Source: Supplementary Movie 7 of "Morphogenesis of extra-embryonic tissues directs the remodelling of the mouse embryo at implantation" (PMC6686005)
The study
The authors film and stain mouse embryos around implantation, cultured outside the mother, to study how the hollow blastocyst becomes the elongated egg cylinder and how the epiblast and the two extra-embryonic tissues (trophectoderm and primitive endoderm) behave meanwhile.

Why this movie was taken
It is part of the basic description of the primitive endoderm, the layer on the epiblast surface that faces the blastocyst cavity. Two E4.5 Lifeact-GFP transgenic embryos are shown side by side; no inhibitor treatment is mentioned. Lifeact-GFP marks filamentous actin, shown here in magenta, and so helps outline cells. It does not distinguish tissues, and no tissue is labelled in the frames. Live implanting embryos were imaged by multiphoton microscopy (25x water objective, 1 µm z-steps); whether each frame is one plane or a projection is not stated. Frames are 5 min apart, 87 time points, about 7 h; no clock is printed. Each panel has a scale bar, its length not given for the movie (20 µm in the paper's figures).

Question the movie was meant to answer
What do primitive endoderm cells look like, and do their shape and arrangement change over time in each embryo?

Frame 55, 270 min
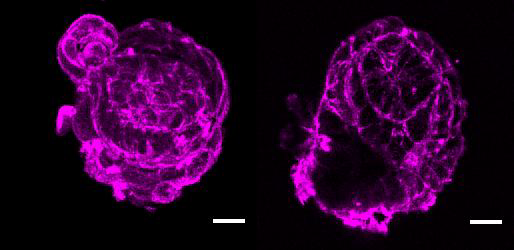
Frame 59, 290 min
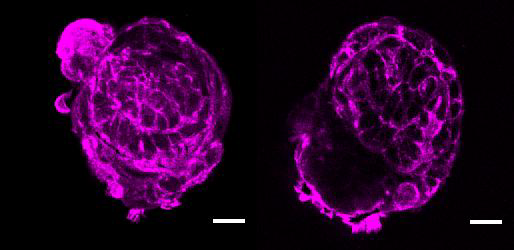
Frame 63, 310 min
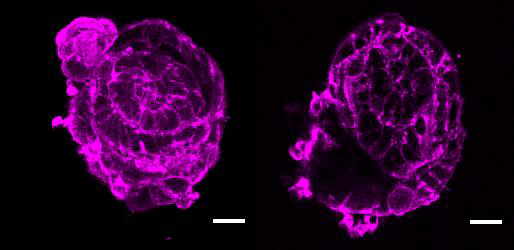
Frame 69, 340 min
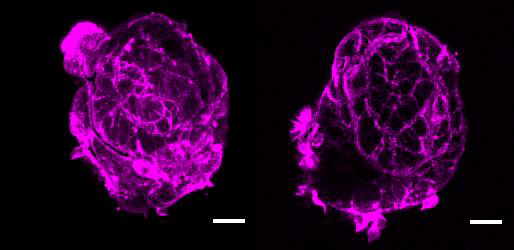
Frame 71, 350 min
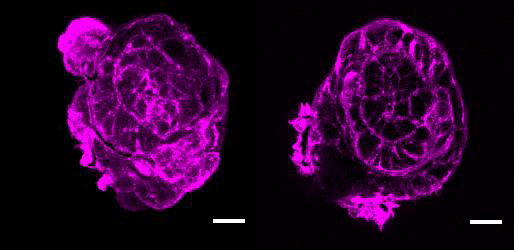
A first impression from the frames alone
A cluster of short actin bars in the PrE opens into a fan of very narrow profiles, then disappears as the layer flattens. From 270 to 330 min, short parallel actin bars sit at nearly the same place under the epiblast tip. From 340 to 365 min, a fan of narrow wedges radiates there from the epiblast boundary to the free surface, between two broader cells. It is gone by 380 min. The wedges look too narrow for each to hold a nucleus at this level, so they may be squeezed pseudostratified cells, pleated lateral membranes or actin cables. I infer that bars and fan are one structure. A pleated membrane store used up during stretching would explain the order: narrow and folded first, then broad and smooth. Compression artefacts sharpen some bars.

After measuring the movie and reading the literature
Narrow endoderm cells likely, membrane pleats unsupported
Thin radiating actin lines seen for about 20 minutes under the tip of one of two implanting mouse embryos are most simply the side walls of tall, narrow primitive endoderm cells, a shape the paper already reports, but no nuclear or membrane label was there to test this.

During implantation the primitive endoderm (PrE) under the epiblast becomes tall and then spreads. The first reader saw actin bars under the epiblast tip, then a fan of narrow wedges, then neither, and proposed a pleated membrane store. The deciding test, nuclei and membrane through depth, cannot be run: the movie has only Lifeact and one view per time. The E-cadherin movies did not resolve this layer.

The structures are there in 1 of 2 embryos. Bright grains or bars lie under the tip in most of frames 55-68, and oblique lines span the layer in frames 70-74. The fan is in luma and crosses compression blocks. The bars are real grains whose square, parallel look is partly compression.

The sequence is less secure. The bars appear exactly where the view jumps (epiblast correlation 0.31), so their real onset is unknown. The fan becomes clear as the outline rounds, gradually, over frames 68-72. Against a pure change of section, one line near x=395 can be followed from frame 55 to 73, so bars and fan may share one border. The loss at frames 74-75 is also local to the PrE. The excess of lines is small: 6-7 against 3-5 in f76-84, only in the outer half of the layer, and 5-6 returns by f85. An earlier count showed none.

Width does not require pleats. Detected spacings in the fan are mostly 4.4-10 um in a layer of about 20 um, an aspect ratio of about 2-4.5, mostly within the paper's columnar class. Gaps near 3 um, seen between bars and as sub-peaks in f72, are too narrow for a nucleus at that level and remain unexplained. Narrow radial PrE lines are seen in 2 of 2 embryos of this movie; the authors arrow those in the left one as columnar cells. Fixed PrE has elongated, adjacent Gata6-positive nuclei.

I favour ordinary columnar or wedge-shaped PrE cells, partly revealed and hidden by a shifting section (62%); then local rearrangement (17%). Pleats (6%) are untested rather than disproved. No other movie could test the sequence (0 of 5 opened). The nearest paper I opened is the source itself, which reports the cuboidal-columnar-cuboidal change but, in the passages and figures read (Fig. 5, Supp. Figs 7-8), not the bars or fan. Supp. Fig. 9 was not opened.

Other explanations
1. Real local rearrangement or widening of PrE cells (a cell leaving, dividing or rounding): about 17%. For: PrE-only correlation drop at f74-75 while the wall near x=384 stays. Against: no nuclei or depth series; fine lines are seen to the right (x 405-430) as the left ones go. 
2. Actin cables or basal protrusions inside broader cells: about 8%. For: bars fill mainly the basal half and are bright. Against: fan lines reach the free surface. 
3. Pleated lateral membrane used as a store: about 6%. For: beaded strands f68-70, some gaps under 3 um, a line persisting from bars into fan, then a thinner layer. Against: ordinary lines of similar spacing recur in the left embryo; no membrane label; Lifeact cannot separate a pleat from a border; no measurement links line loss to membrane use. 
4. Compression artefact as main cause: about 7%. It shapes the bars; the fan is in luma, oblique and crosses blocks.

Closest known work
Nearest: PMC6686005 (opened; the source): same embryos, same cuboidal-columnar-cuboidal change; left over as new is only the local bar cluster and brief fan, in one embryo, cause untested. PMC1978209 (opened, passages): columnar visceral endoderm thickening at the distal tip at E5.5; later stage, no live actin. PMC7816124 (opened, passages): epiblast reshaping by polar TE and basement membrane; no PrE fan in the passages read. Seen in search only, not opened: PMC3274502 (rosettes in visceral endoderm, later stage), PMC12005724 (wedge cells and surface removal in an apical constriction model).

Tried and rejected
Luma versus colour split to test whether the fan is compression: it is not; bars partly. Mid-height line counts: similar before and after, no support for a transient; lower-prominence counts at four radii: excess only at the two outer radii in f71-73, and a late return. Straight-line profiles miss visible lines (left f25, f66), so their nulls were not used, and they give right-embryo medians of 7.7-10.2 um in f71-73 against 10.7-11.3 um in f79/83, a modest difference. A global focus jump as the cause of the f74-75 loss: not supported. E-cadherin Movies 4 and 6 as a membrane test: distal PrE not resolved. Spliced repeats: no adjacent identical frames (right panel correlations 0.60-0.90). Literature for PrE lateral pleats: two searches, none found.

